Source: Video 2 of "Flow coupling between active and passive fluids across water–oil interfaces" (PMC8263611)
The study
The authors place water-based droplets of a cell-free active fluid, in which kinesin motor clusters slide and extend microtubule bundles and so stir the surrounding liquid, in passive fluorinated oil. They study how flows inside the droplet relate to the geometry of the droplet and of the oil around it.

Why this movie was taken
It compares droplets squeezed between two plates into a cylinder-like shape (height 2 mm, radius about 2.4 mm) with two thicknesses of surrounding oil, 2.6 mm and 1.1 mm. The first and last frames suggest that the thick layer is shown first and the thin layer last. White dots are 3-µm fluorescent tracer particles in the active fluid; the microtubules themselves are not shown. Labels mark the acrylic container, the oil (brown ring) and the water-oil interface. The movie opens on a fading title card. The clock is hour:minute:second, 00:00:04 in the first frame and 00:03:58 in the last; it may restart between conditions. Scale bar 2 mm.

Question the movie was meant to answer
How do the tracers move inside the droplet, and does their motion differ between the two oil layer thicknesses?

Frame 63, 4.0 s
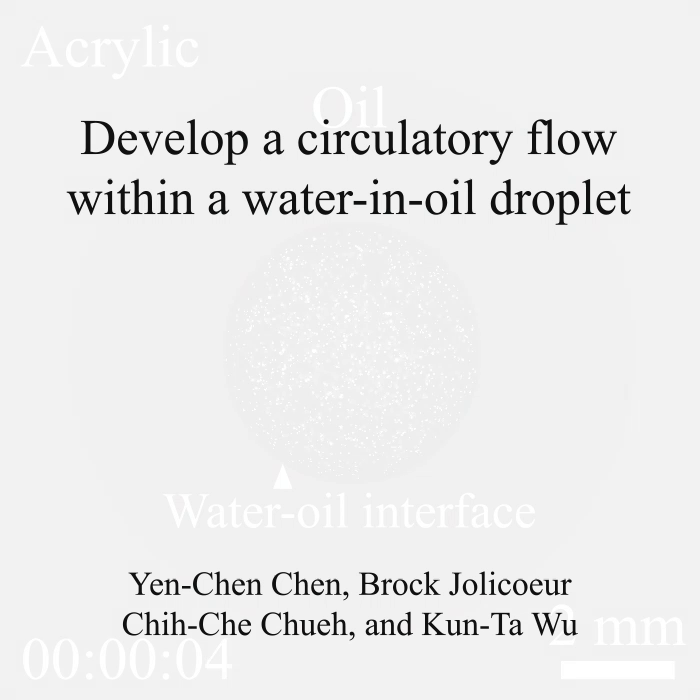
This droplet is a cell-free active fluid: microtubules gathered into bundles, with clusters of kinesin motors bridging them. In related preparations, each cluster burns ATP as its motors walk along neighbouring microtubules. Where those filaments point in opposite directions, they slide apart, so bundles lengthen, buckle, break and re-form, dragging the surrounding water with them. Left unconfined, such networks usually stir chaotically, but confinement can organise the stirring into a persistent circulation. Here the confinement includes a deformable, flowing boundary: motion at the water-oil interface can drag the passive oil, and the oil resists according to how close the rigid acrylic wall lies. The experiment asks whether changing the oil thickness alters flow inside the droplet.

For now, the active fluid is contained in a round, compressed droplet, with a broad oil ring between it and the acrylic, consistent with the 2.6 mm condition. Tracers are scattered throughout the water phase, with none evident in the oil, so they should report flow across most of the droplet. The motors are probably already working, but a single frame under a fading title card cannot show speed or direction; the "circulatory flow" in the title is still a claim to test.

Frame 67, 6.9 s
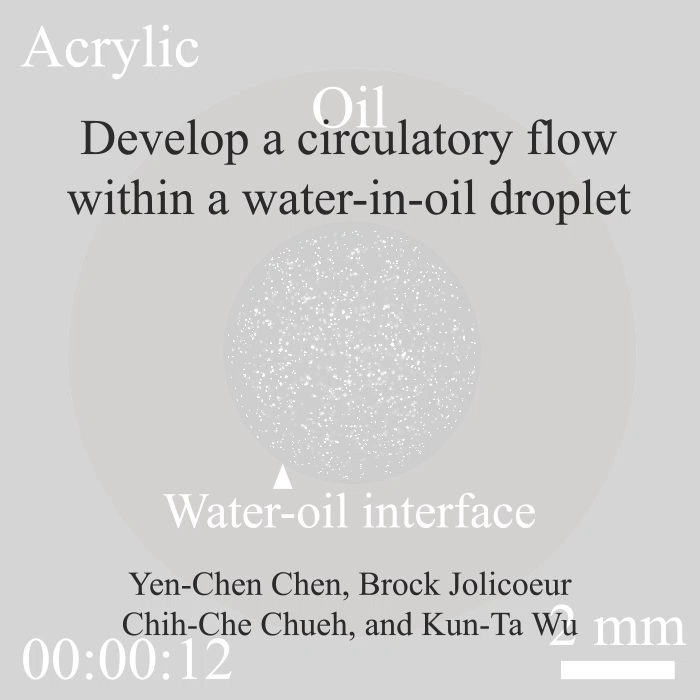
The active fluid is already circulating. Over these eight seconds of clock time, about 85% of the tracers that can be followed in the outer part of the droplet advance counterclockwise, averaging 6-7 µm per second around its centre, and every sector of that ring drifts the same way. The separate pushes of many unseen bundles therefore add up to one rotation before the title card has faded. Inside about two-fifths of the radius the water does not join in; it drifts weakly clockwise, so the droplet is not turning as a rigid body.

The rotation is easy to miss because this machinery moves liquid slowly. In a related kinesin-microtubule fluid the mean speed saturates at about 6 µm per second (PMC9630547). A tracer here covers only about 70 µm, a few percent of the radius, and a full lap near the edge would take roughly twenty minutes, so circulation shows as neighbouring tracers drifting the same way.

The oil ring measures about 2.7 mm against the scale bar, supporting the thick-oil condition. Any drag the droplet exerts on that oil remains invisible, because the oil shows no tracers.

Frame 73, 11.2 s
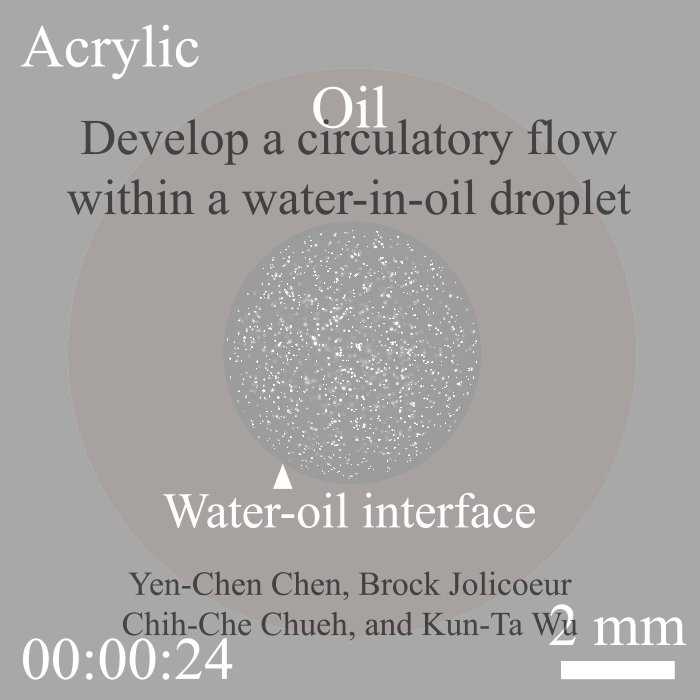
The active fluid carries its outer tracers counterclockwise as a coherent ring. Over these 12 seconds of clock time, more than nine in ten tracers between about 0.7 and 0.9 of the radius advance that way, averaging 8-9 µm per second, while those inside two-fifths of the radius drift clockwise at 3-4 µm per second. The bundles are unseen, but such a ring means that their pushes are aligned around the droplet instead of cancelling. At this speed a tracer moves about 100 µm, close to the distance between neighbouring tracers, so a displaced dot is easily mistaken for its neighbour; the rotation emerges only from many tracers together. Some dots are sharp and others faint, probably because they lie at different depths.

The tracers remain evenly spread, as expected if nearly incompressible water moves them without trapping them. The interface stays fixed and round, which suggests that surface tension easily holds the droplet's shape against active stresses. Interfacial fluid could still slide along that fixed outline and drag the oil.

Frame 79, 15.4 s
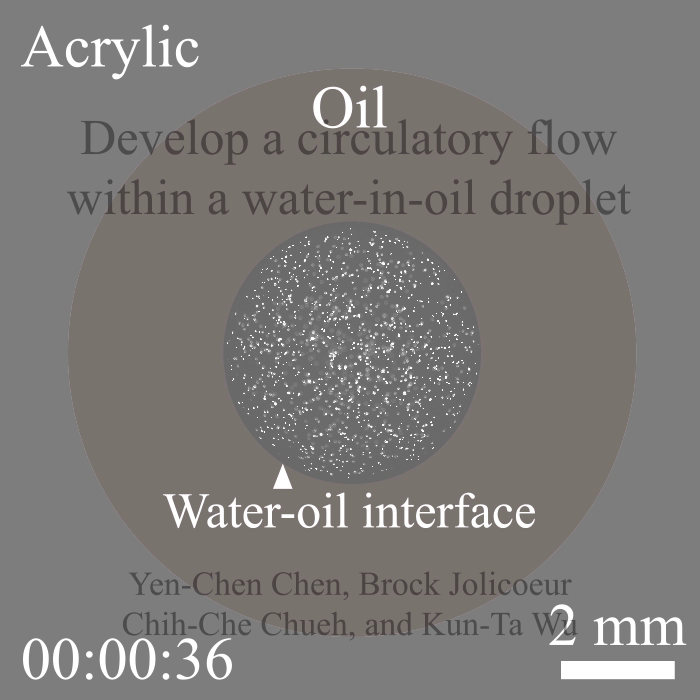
The active fluid keeps its counterclockwise ring turning: over these 12 seconds of clock time the outer tracers average about 7 µm per second around the droplet's centre, and no sector lags below about 5. Diffusion is too weak to explain this, since a 3-µm bead in water would wander only about 3 µm in 12 seconds and in no preferred direction. The droplet is not being dragged as a whole either, because its interface stays put and tracers on opposite sides move in opposite directions. At this size and speed viscosity overwhelms inertia, so flow would die almost at once without continued forcing, and leftover motion from loading cannot sustain it.

Bundles sliding now are the likeliest source. Without a motor-free droplet, thermal convection or surface-tension gradients could also drive liquid, though neither would readily select one rotation around the whole rim. The oil's response is still unseen.

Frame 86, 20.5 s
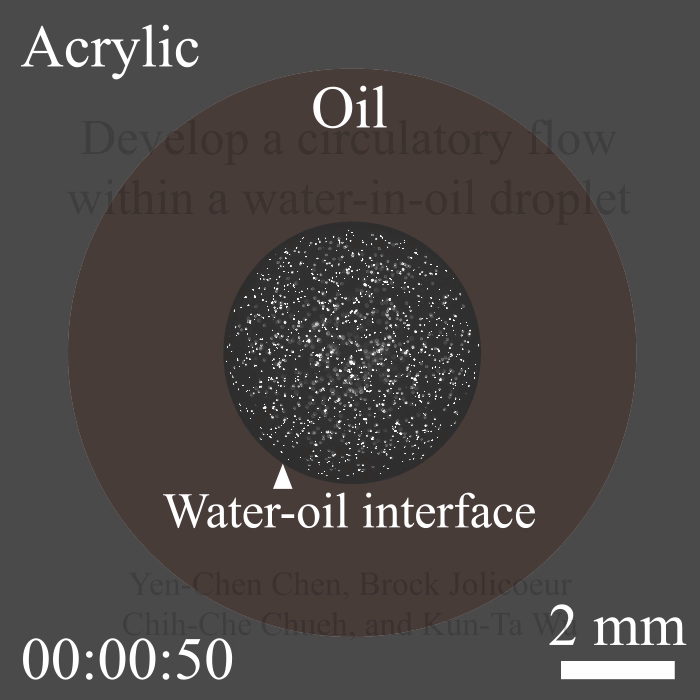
The active fluid keeps circulating steadily over these 14 seconds of clock time: the outer tracers still average 7-8 µm per second counterclockwise, with no pause or burst, so the driving is persistent. The centre remains nearly without net rotation even though its individual tracers move at about 9 µm per second, which means that local flows there point in different directions and cancel. The interface neither shifts nor deforms.

Sharp tracers reach the rim, while blurred ones gather toward the middle. The flattened droplet probably bulges outward at mid-height, where surface tension rounds its side, so the rim is shallower and the interior includes water above and below focus. Rim tracers would then report mid-height flow, while interior ones mix several depths that may move differently. That mixing of depths could exaggerate the disorder of the centre.

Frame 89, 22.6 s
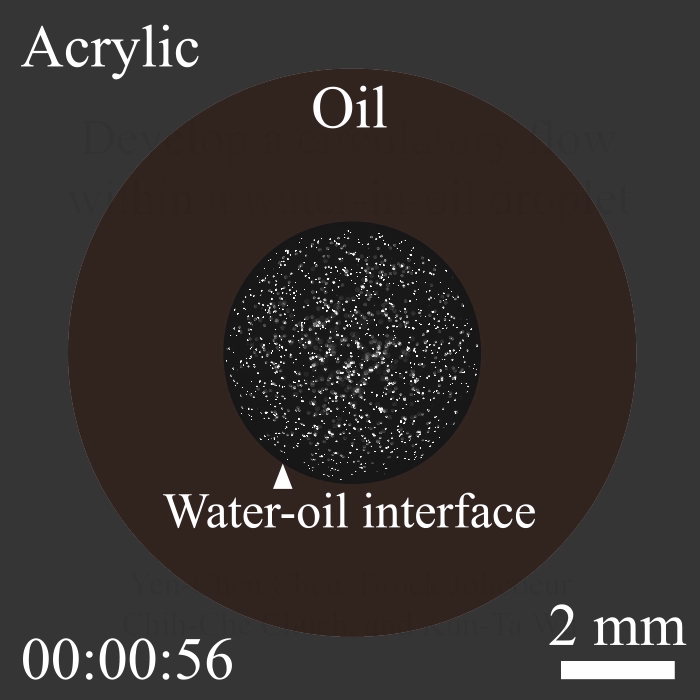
The active fluid has a slow middle inside its counterclockwise ring. Over these six seconds the outer tracers advance counterclockwise at about 8 µm per second, nine in ten of them in that sense, while the innermost water shows little net rotation, and a loose group of blurred tracers there stays recognisable. Averaged over the recording so far, a few counterclockwise swirls lie a third to two-fifths of the radius from the centre and leave a small, slow region between them that turns the other way. Neighbouring swirls of the same sense must do this, because their inner edges move in opposite directions.

Smooth flow over several hundred micrometres is expected, since viscosity and long, linked bundles make liquid move together. The group stays similarly blurred, so the flow has probably not carried it far up or down. The interface remains round and fixed. The darkening background is only the title card fading, so it says nothing about motor activity.

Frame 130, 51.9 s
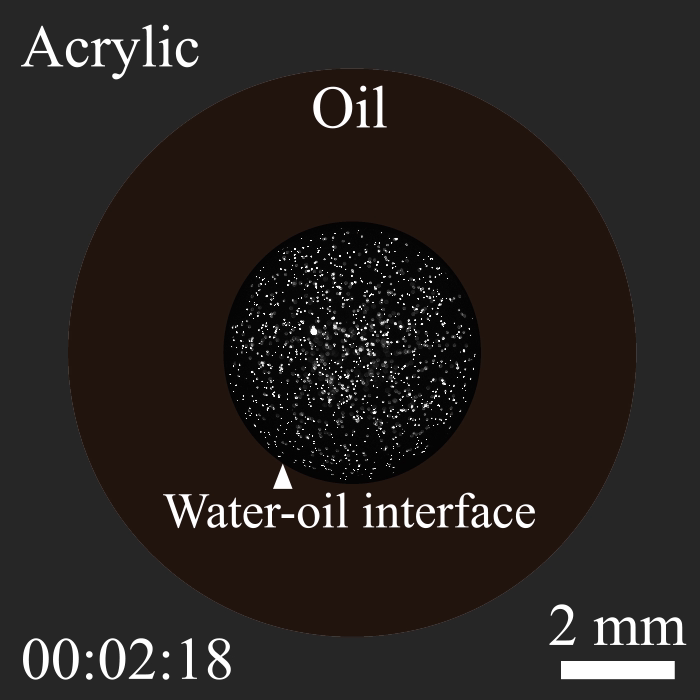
The active fluid is turning one way around the droplet while its most conspicuous particle goes the other way. Over these 82 seconds of clock time the outer tracers keep circulating counterclockwise at about 8 µm per second, far enough to sweep roughly 20 degrees. A bright particle, probably a clump of tracers, stands out about a quarter of the way from the droplet's centre to its rim. Over the last 42 seconds it travels about 0.4 mm, or 9-10 µm per second, clockwise about the centre and outward to about a third of the radius.

The clump is therefore a poor guide to the whole droplet. It lies inside the ring, where the inner water still has a slight net clockwise drift and tracers around the clump move in scattered directions. A local eddy between the counterclockwise swirls, or flow at a different depth, would carry it this way.

The clump became conspicuous only partway through this interval, perhaps by being carried into focus. The interface remains fixed and round, and any motion of the oil stays unseen.

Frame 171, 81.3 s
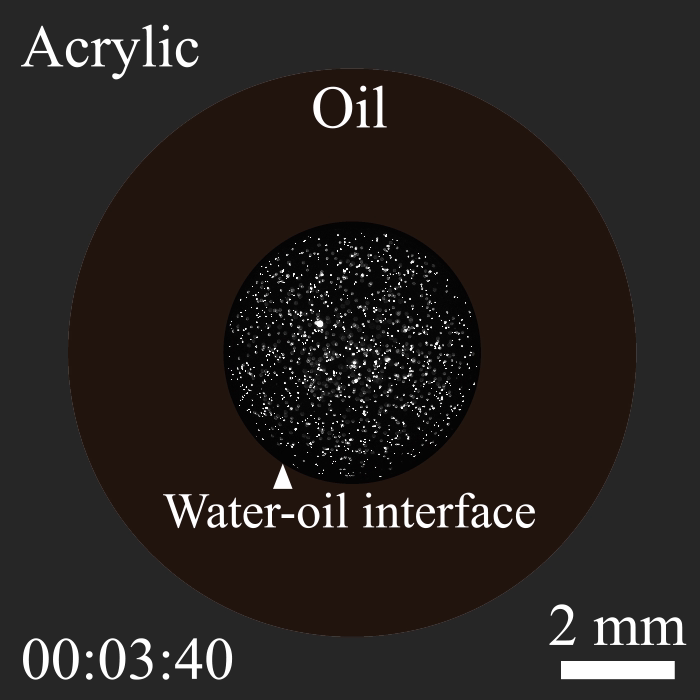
The centre of the active fluid joins the rotation. Over these 82 seconds of clock time the water inside two-fifths of the radius goes from almost no net rotation to a clear counterclockwise drift of about 3 and then 4-5 µm per second, while the outer ring holds at about 7. The flow between the inner swirls has reorganised, and the circulation now reaches closer to the axis. The ring's steadiness suggests that total driving has not changed, so unseen bundles have more probably realigned than become more active.

The clump does not follow this change. It slows from about 7 to 2-3 µm per second and bends clockwise through at least a right angle, first edging outward, then coming back in to about a third of the radius. Its net advance about the centre is only 12-13 degrees clockwise. Late in the interval, tracers around it move at around 10 µm per second, mostly counterclockwise on average. The clump must be in slower water at another depth, perhaps near a plate, or be too heavy to follow the flow, so it does not represent the smaller tracers. The interface stays round.

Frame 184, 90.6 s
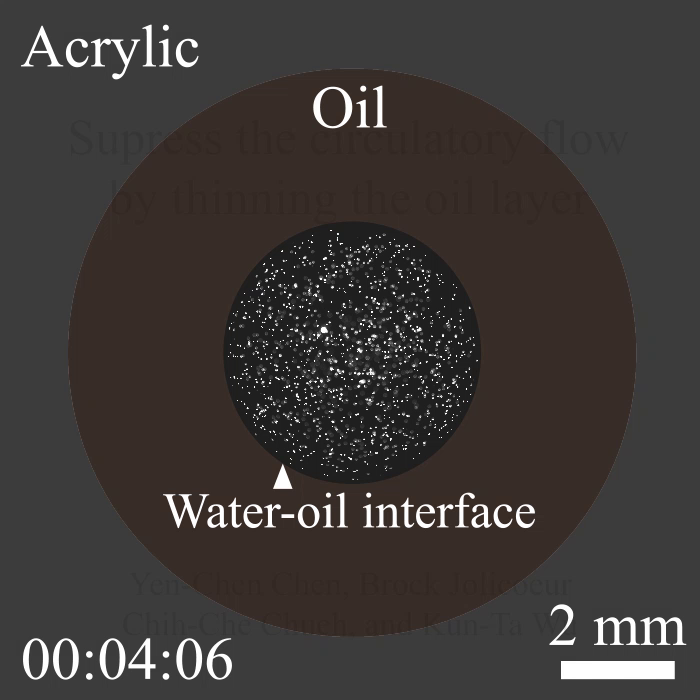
The active fluid still circulates counterclockwise, now from rim to inner water: over these 26 seconds of clock time the outer tracers average about 7 µm per second in that sense and the inner ones about 4. The clump heads mainly inward instead. It covers about 0.13-0.14 mm at roughly 5 µm per second, ending a little over a quarter of the radius from the centre with hardly any change in angle. The tracers around it are swept counterclockwise at up to 8-9 µm per second, and also somewhat inward, so the clump shares only part of the local motion. A different depth, or drag from a plate, would explain the mismatch.

The droplet and its thick oil ring are unchanged, while the incoming title claims that thinning the oil suppresses circulation. A plausible reason is that stationary acrylic nearer the interface would shear the oil more steeply and resist its rotation more strongly. The nearby plates also resist it, however, so the effect remains to be shown.

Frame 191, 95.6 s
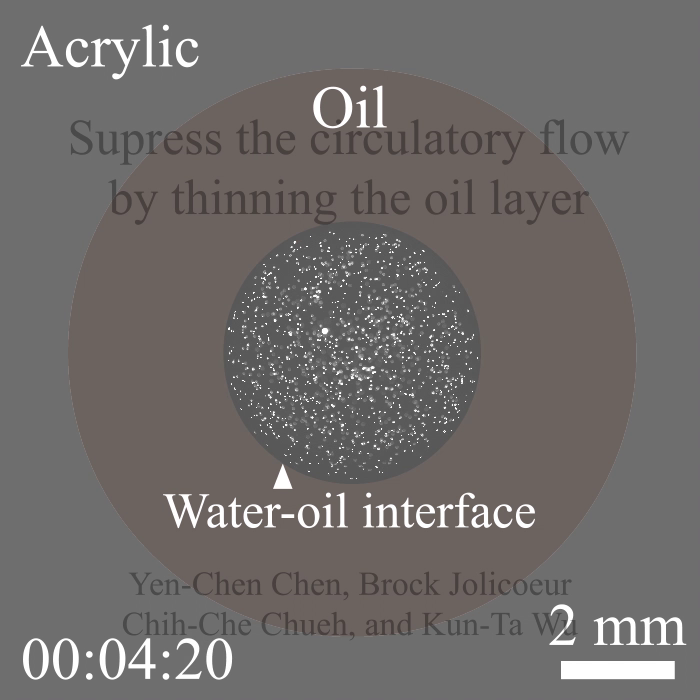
The clump has nearly stalled while the active fluid keeps circulating around it. Over these 14 seconds of clock time it creeps roughly 0.03 mm inward, about 2 µm per second, whereas small tracers within 0.3 mm of it typically move at about 9 µm per second. The outer ring turns counterclockwise at nearly 8, with nine in ten tracers sharing that sense. The motors have therefore not run down. The contrast with its neighbours suggests that the clump sits at another depth, possibly close to a plate where water is held nearly still, so its stall says little about the flow as a whole.

The interface stays round inside its thick oil ring. As the title card takes over this sequence, the circulation named in the opening title is visible in the tracers themselves: the outer water has turned the same way throughout. The clump, which drifted clockwise near the centre, was the exception. The thin-oil comparison has not begun.

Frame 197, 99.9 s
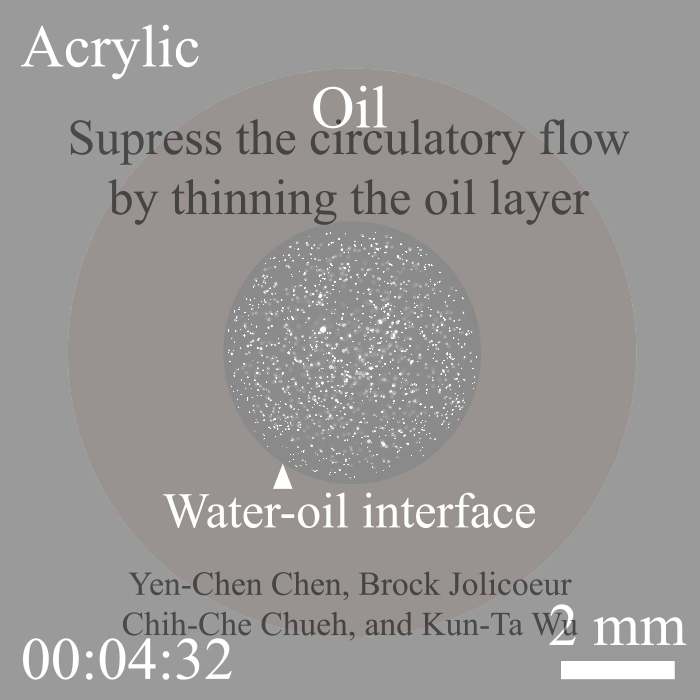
The active fluid shears strongly between its circulating ring and its centre. Over these 12 seconds of clock time the outer tracers advance counterclockwise at about 8 µm per second, while the innermost water averages only about 1 in the same sense. The clump lies near this boundary and creeps 0.04-0.05 mm, about 3-4 µm per second, now slightly outward. The shift is small but builds gradually, which argues against the clump being stuck to a plate, though it could still be slowed near one.

A loose group of tracers farther out on the same side drifts inward, toward the clump. Water there moves counterclockwise at around 9 µm per second with an inward part of about 4, so the group is probably riding the circulation along a path that is not a perfect circle. Off-centre swirls within the ring would bend streamlines in this way. The interface stays fixed, and this is still the thick-oil droplet, so its fading contrast says nothing about suppression.

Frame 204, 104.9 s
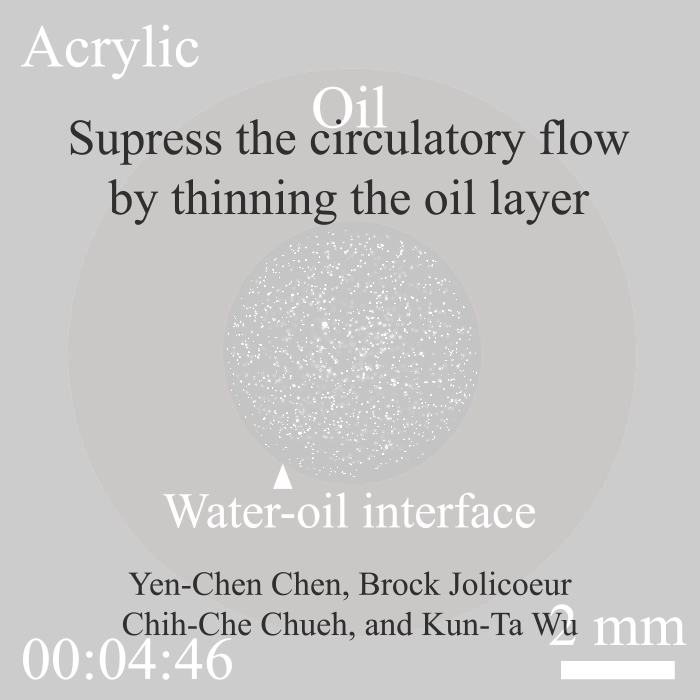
The active fluid's outer ring keeps turning counterclockwise at about 7 µm per second, yet the clump again moves clockwise, against it. Over these 14 seconds of clock time the clump travels about 0.08-0.09 mm, roughly 6 µm per second, advancing some 7 degrees around the droplet's centre while edging slightly outward. Such a speed would be hard to sustain beside a plate, so settling alone does not explain its earlier near-stall. A small eddy inside the ring, or flow at another depth, fits better, probably as unseen bundles extend and rearrange.

The inner water as a whole has only a slight counterclockwise drift, so opposite local motion there is not surprising. The small tracers can still be followed through the fading contrast, and close to nine in ten of the outer ones share the counterclockwise sense. The interface stays fixed beside the thick oil. The circulation therefore continues as this sequence fades out, and its suppression is still untested.

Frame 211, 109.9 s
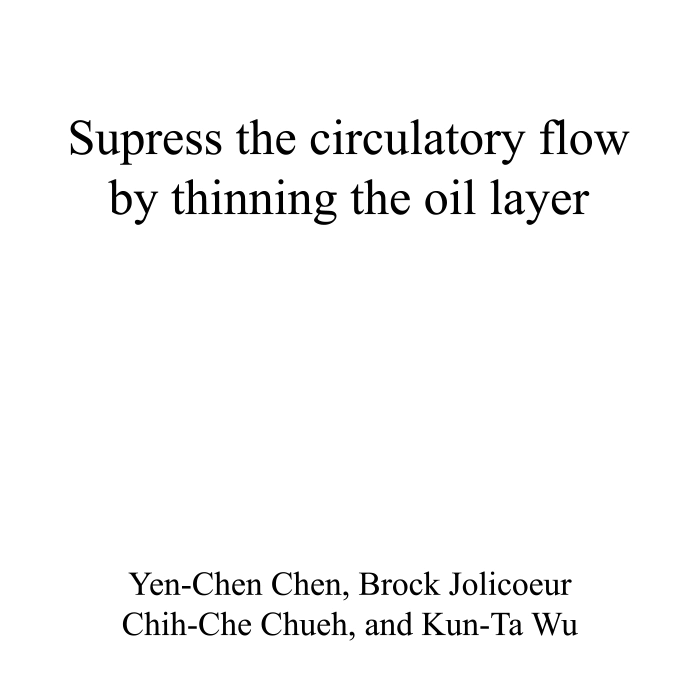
The active fluid is still circulating when this sequence fades out: in the last seconds in which tracers can be followed, the outer ring turns counterclockwise at about 8 µm per second with nine in ten tracers in step. The clump speeds up meanwhile, covering about 0.14 mm in 10 seconds, roughly 13-14 µm per second compared with about 6 before. It still goes clockwise and slightly outward, advancing some 10 degrees around the centre, so it travels against the ring. Bundles extending nearby have probably strengthened a local eddy or a flow at its depth.

In this thick-oil droplet, then, one counterclockwise circulation persists for nearly five minutes around a less orderly centre, and the clump samples only that centre. At this speed the ring has completed roughly a quarter of a lap. The blank card marks the end of the sequence, not of motor activity. If thin oil works by adding drag at the interface, motors should keep stirring the next droplet and tracers should still move locally, while this shared rotation weakens.

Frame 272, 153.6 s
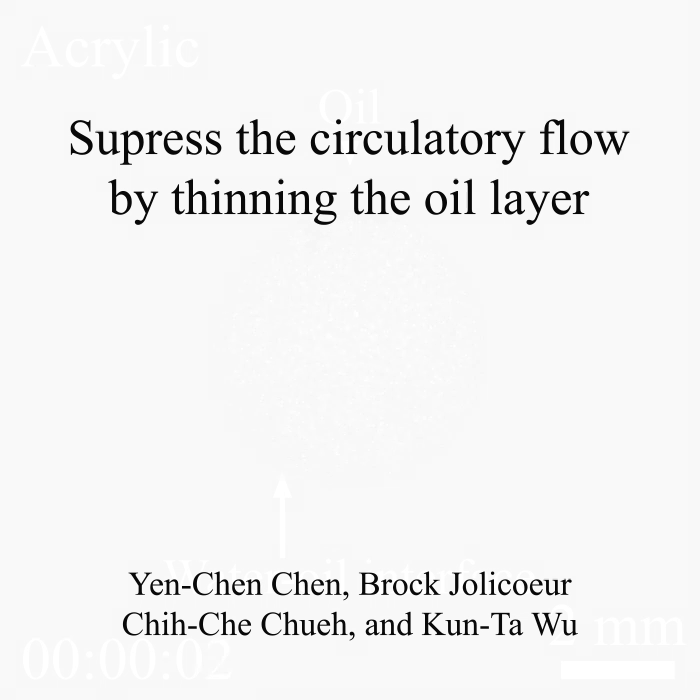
The active fluid is now seen in a second recording: the clock has restarted and reads 2 seconds, so nothing here continues the first droplet's circulation or its history. The droplet's faint disc is about 2.4 mm in radius, slightly larger than the roughly 2.3 mm measured before, so a large difference in flow would be hard to blame on droplet size. Its tracers already reach from centre to rim, but this single faded view gives no speed or direction, and the oil's outer edge is too faint to measure.

Drag from the nearer acrylic is probably not the whole story. With plates only 2 mm apart, a rough estimate has sideways oil motion dying away within about 0.6 mm of the interface, so acrylic 1.1 mm away would add only several percent to the drag. If thin oil does suppress circulation, the active flow is probably unusually sensitive to its boundary, or the oil moves in a more complex three-dimensional pattern.

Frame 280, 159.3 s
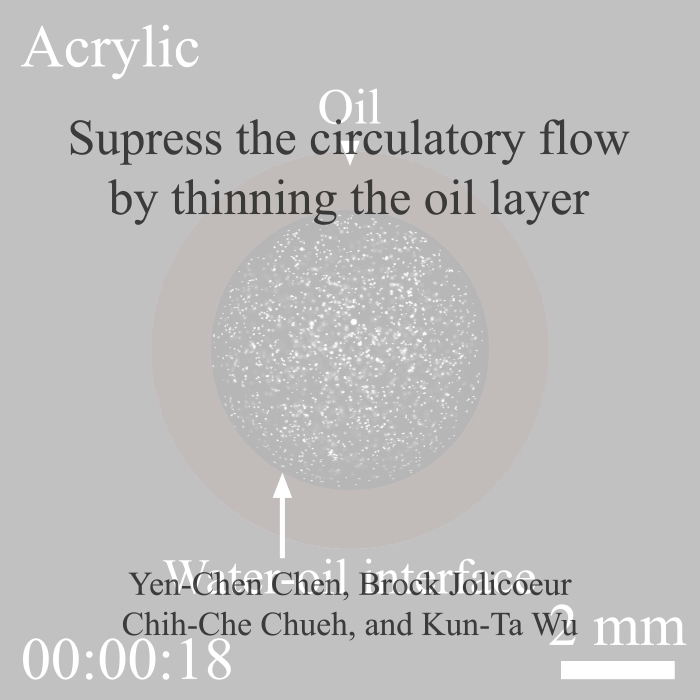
The active fluid is clearly stirring inside the thin-oil droplet, but it is not circulating as the first one did. The oil ring measures about 1.06 mm, confirming the 1.1 mm condition. Over these 16 seconds of clock time the outer tracers move individually at about 7 µm per second, against about 10 before, yet their average around the droplet's centre is only about 1 µm per second clockwise, and four in ten go the other way. Motors are therefore still burning ATP and extending bundles, but their pushes mostly cancel. The flow is broken into eddies turning in both senses, side by side across the droplet.

A bright clump, probably aggregated tracers, lies about a fifth of the radius from the centre. It moves smoothly by roughly 0.12 mm in 14 seconds, about 8 µm per second, almost straight toward the centre. One eddy could carry it so, and since the first droplet's clump did not follow its ring, this path says little about circulation. The evidence for suppression is the missing shared drift of the small tracers.

